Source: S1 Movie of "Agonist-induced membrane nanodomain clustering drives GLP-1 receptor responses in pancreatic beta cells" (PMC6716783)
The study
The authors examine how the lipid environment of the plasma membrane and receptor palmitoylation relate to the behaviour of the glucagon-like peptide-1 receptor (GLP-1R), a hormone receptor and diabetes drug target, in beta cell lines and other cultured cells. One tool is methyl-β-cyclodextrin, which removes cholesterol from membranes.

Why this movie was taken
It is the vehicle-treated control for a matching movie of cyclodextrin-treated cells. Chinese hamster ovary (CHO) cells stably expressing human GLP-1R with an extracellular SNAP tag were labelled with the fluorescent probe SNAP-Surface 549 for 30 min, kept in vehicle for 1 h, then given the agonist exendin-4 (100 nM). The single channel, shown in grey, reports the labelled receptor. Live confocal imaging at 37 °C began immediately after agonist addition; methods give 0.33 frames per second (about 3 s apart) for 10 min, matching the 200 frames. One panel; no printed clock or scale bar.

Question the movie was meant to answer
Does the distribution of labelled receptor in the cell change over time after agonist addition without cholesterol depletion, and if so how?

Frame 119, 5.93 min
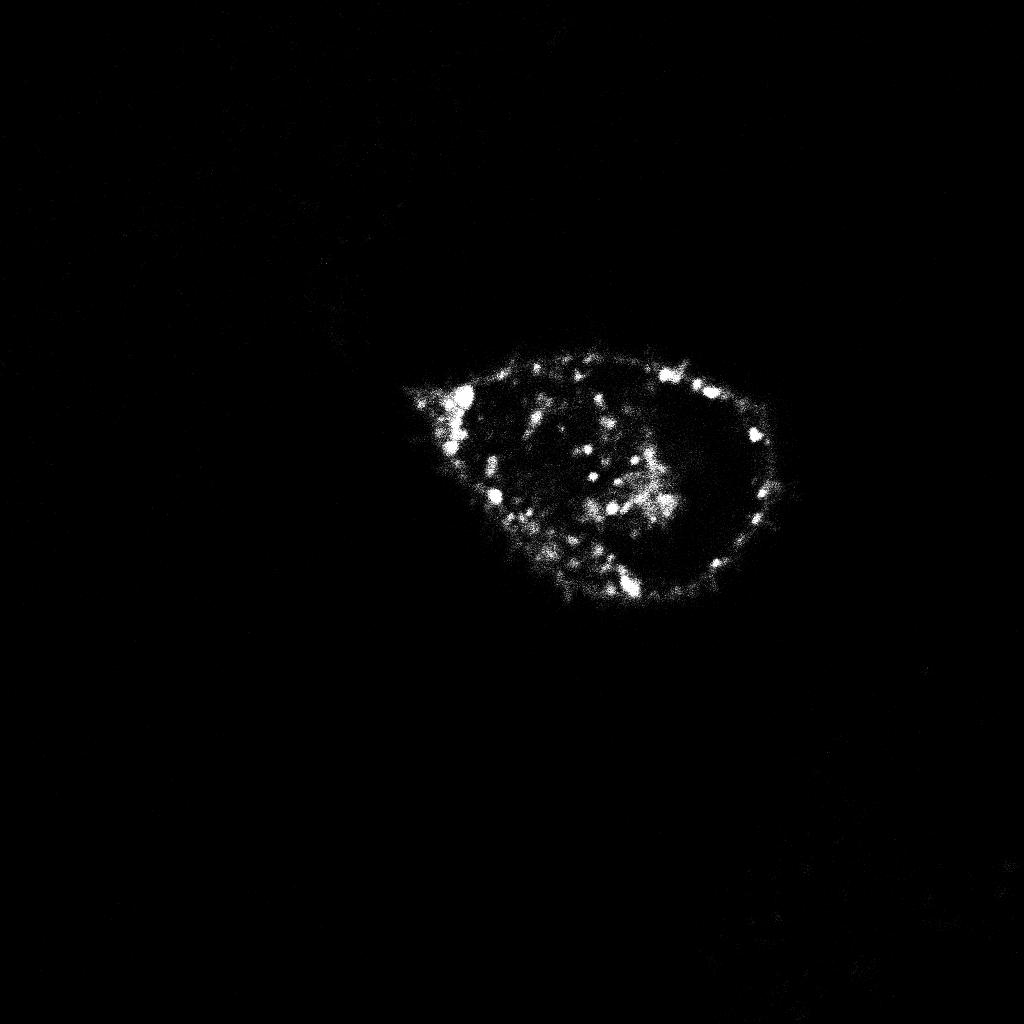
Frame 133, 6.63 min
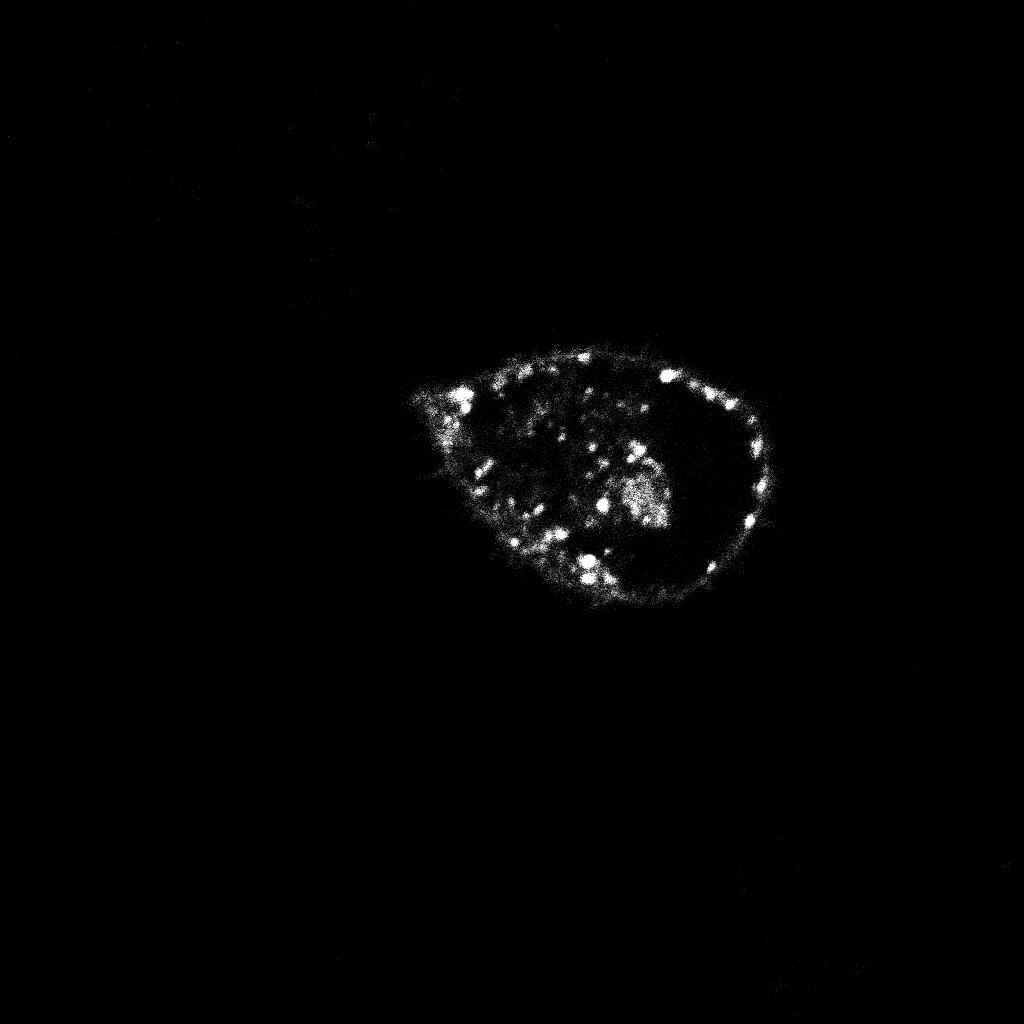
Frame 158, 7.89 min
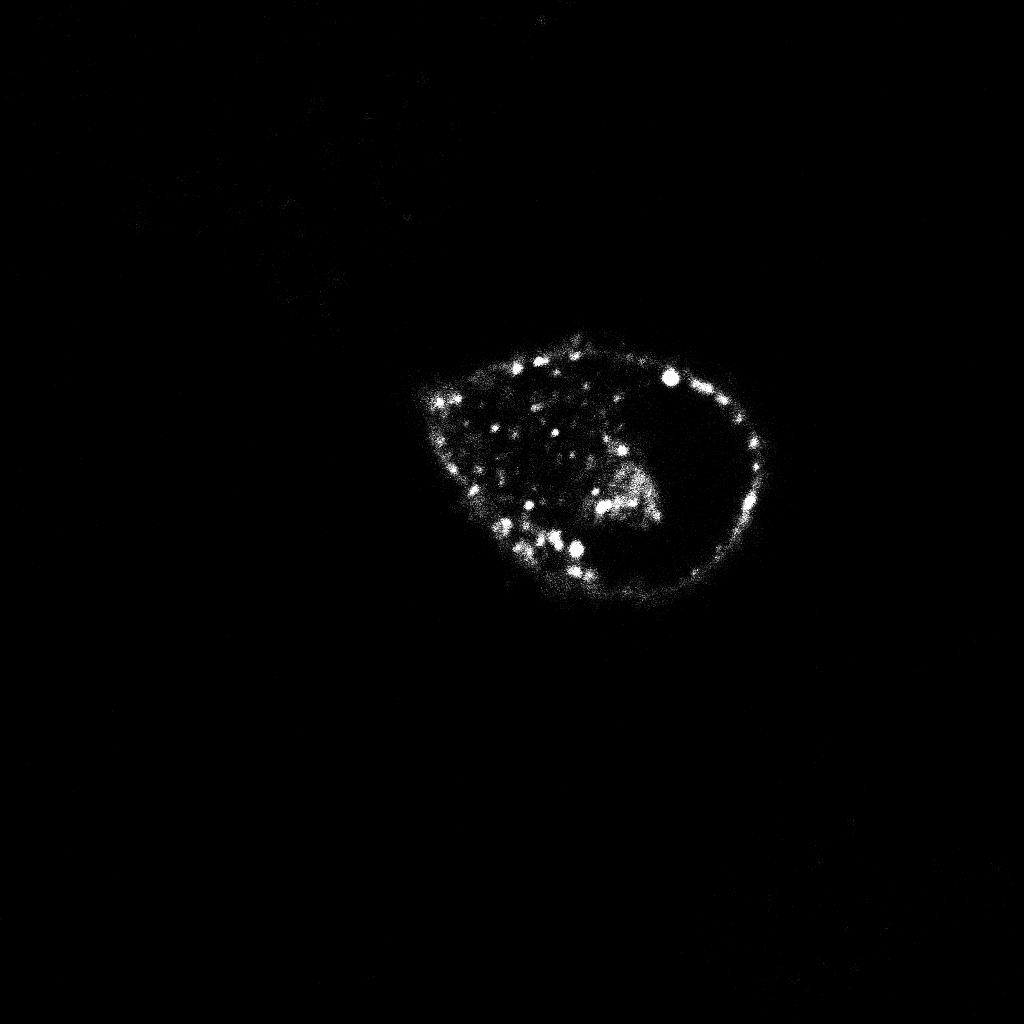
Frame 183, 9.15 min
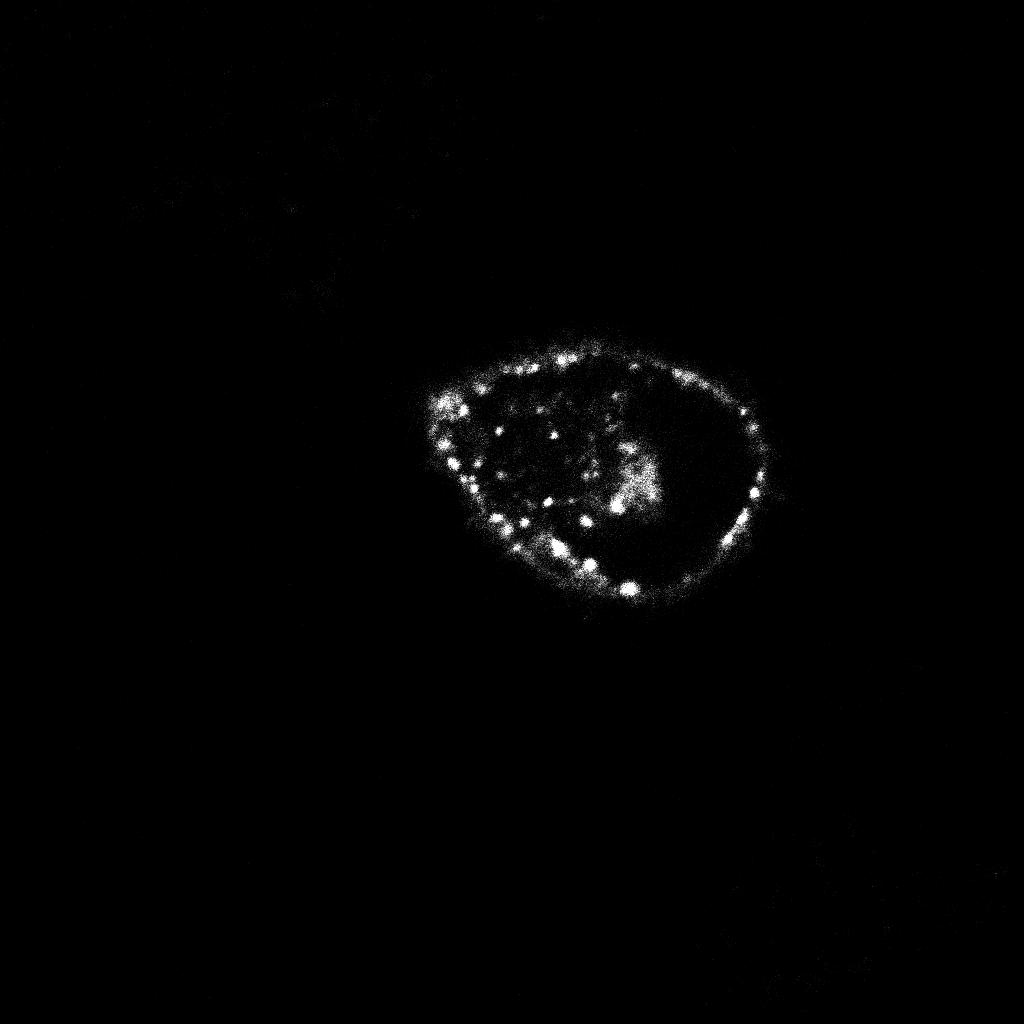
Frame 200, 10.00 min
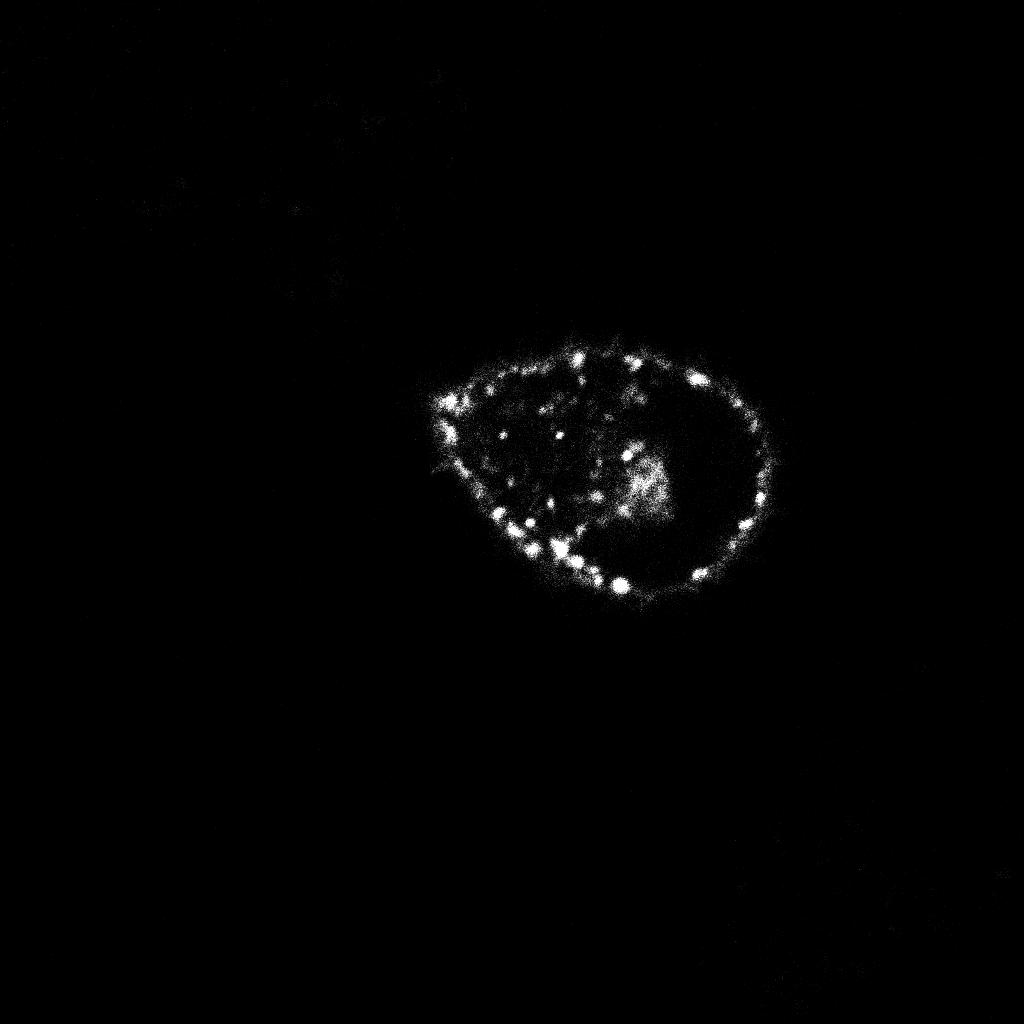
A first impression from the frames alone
The same narrow corridor carries receptor-bearing structures repeatedly, not just in one transfer. Seen: two vesicles at the patch corner separate along this direction between 8.54 and 8.84 min, a strand occupies it at 9.40 min, an arm-like row joins the marginal body at 9.70 min, and a dim chain of spots still lies along it at 10.00 min. The notes describe a single transfer at 9.35-9.55 min. Inference: a persistent track may support repeated outward delivery, and so possibly receptor recycling toward the cortex within ten minutes of agonist. Net direction is not established for the later chain.

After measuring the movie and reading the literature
One endosome moves outward in two legs
In one cell, one blob carrying the GLP-1 receptor leaves the area beside the nucleus, pauses halfway, then appears to stretch and split, part of it reaching a cluster near the cell edge, so the 'busy corridor' is probably one passage seen at successive stages rather than repeated deliveries.

What is missing comes first. Whether the path is a microtubule, whether receptor returns to the surface, and whether the beads of frame 189 all come from the vesicle seen before them cannot be tested in this file: there is no cytoskeletal label, no surface assay, and 3 s between frames. Everything below rests on one passage in one cell.

The first reader proposed that a narrow path between the perinuclear patch and endosomes at the lower margin carries receptor repeatedly. The structures listed are present, but following them frame by frame changes their meaning.

A vesicle at the patch corner moves outward by about 28 px between frames 168 and 176, then pauses until frame 188; automatic tracking found this first leg independently. A strand then joins it to the vesicle still at the corner. Over two frames strand and vesicle become a row of beads, and the leading part reaches the marginal body by frame 191. This second leg spans three frames and was lost by automatic tracking. Signal in the middle of the path falls as the margin brightens, but the margin gains more than the path loses and then dims, so other or out-of-focus input is involved.

What remains does not travel outward: the residual spot goes from 60 to about 51 px and the arm from about 80 to 74, both slightly toward the patch. The most economical reading is one journey in two legs with remnants, rather than several deliveries. A short-lived tubule between two endosomes is a close alternative.

Both legs coincide within about one vesicle width, so a shared track is plausible. But the line was chosen after seeing the movie, two other rays fill comparably at earlier times, and only one of sixteen automatic directed runs is an outward run on this path. The corridor is not shown to be special.

No repeat was tracked in three other movies. Strands or bead rows appear by eye in two beta-cell movies, both given exendin-4 without cyclodextrin and one carrying the C438A mutant; one kymograph showed no clean transit. None was noticed in six sampled cyclodextrin frames, but the motility rate did not separate that movie from this one.

The source paper uses these movies to measure loss of surface receptor; I found no vesicle path in the text passages or in Figs 2 and 5. Its closest supplementary panels were available only as legends. Stop-and-go motion and tubule fission are well known, and published assays report slow GLP-1R recycling after exendin-4. This is an ordinary endosomal behaviour, seen once.

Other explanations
(1) A track reused by separate outward cargoes: about 0.12. For: a strand leaves the patch-corner body at 186-188 and joins the paused vesicle, so some of the material in leg 2 may be new. Against: 0 additional vesicles make the whole passage; the late structures are static or move inward.
(2) A transient tubule bridging perinuclear and marginal endosomes that pearls or snaps: about 0.2; may coexist with the best reading. For: strand, bead row, inward remnants. Against: a continuous strand is seen in only about 2-3 frames.
(3) Chance alignment or out-of-plane structures: about 0.08. For: other rays also fill (237 and 247 degrees), the line was chosen after the fact, and the margin gains more than the path loses. Against: the monotonic 24-s run and tracked leg 1.
(4) Recycling to the surface as the consequence: untested, no surface-exposure assay; the endpoint is a body inside the cell outline that is still present at frame 200.

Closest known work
Nearest, opened in passages: PMC3091875, live imaging of tubule fission from endosomes and bidirectional short-range movement on microtubules. Same: tubule pinching and short runs. Differs: EGF/transferrin cargo, drug tests. Left as new: only that one GLP-1R-bearing example shows this sequence within 10 min of exendin-4.
Also opened in passages: PMC9845747 (review, stop-and-go and bidirectional endosomes, motor-driven tubulation); PMC9081326 (review, KIF13A-extended recycling tubules); PMC4930482 (perinuclear vesicle cloud with some vesicles released to fast transport); PMC5913239 (GLP-1R recycling by FACS and tubular/recycling endosomes by EM; exendin-phe1 recycles rapidly compared with exendin-4); PMC7664906 (recycling slower after exendin-4 than GLP-1); PMC7921015 (live GLP-1R-GFP imaging of internalization, Rab11 by BRET). No single-vesicle GLP-1R path found in the passages read. Abstract only: PMC4021352, PMC5179261.

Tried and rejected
First crop missed the cell. Automatic tracking found leg 1, lost leg 2 at the split, and gave a likely mislinked inward run at the marginal body. Ray comparison: post hoc, and two other rays also fill before frame 170, so uniqueness was dropped. Directed-run rate does not discriminate movies and S2 drifts up to 31 px. Intensity balance does not close. S3 spoke kymograph shows no clean transit. Earlier history of the vesicle (dim and bright spots at 15-65 px in frames 120-165) was not resolved into identities. Searches for live GLP-1R vesicle tracks found none.

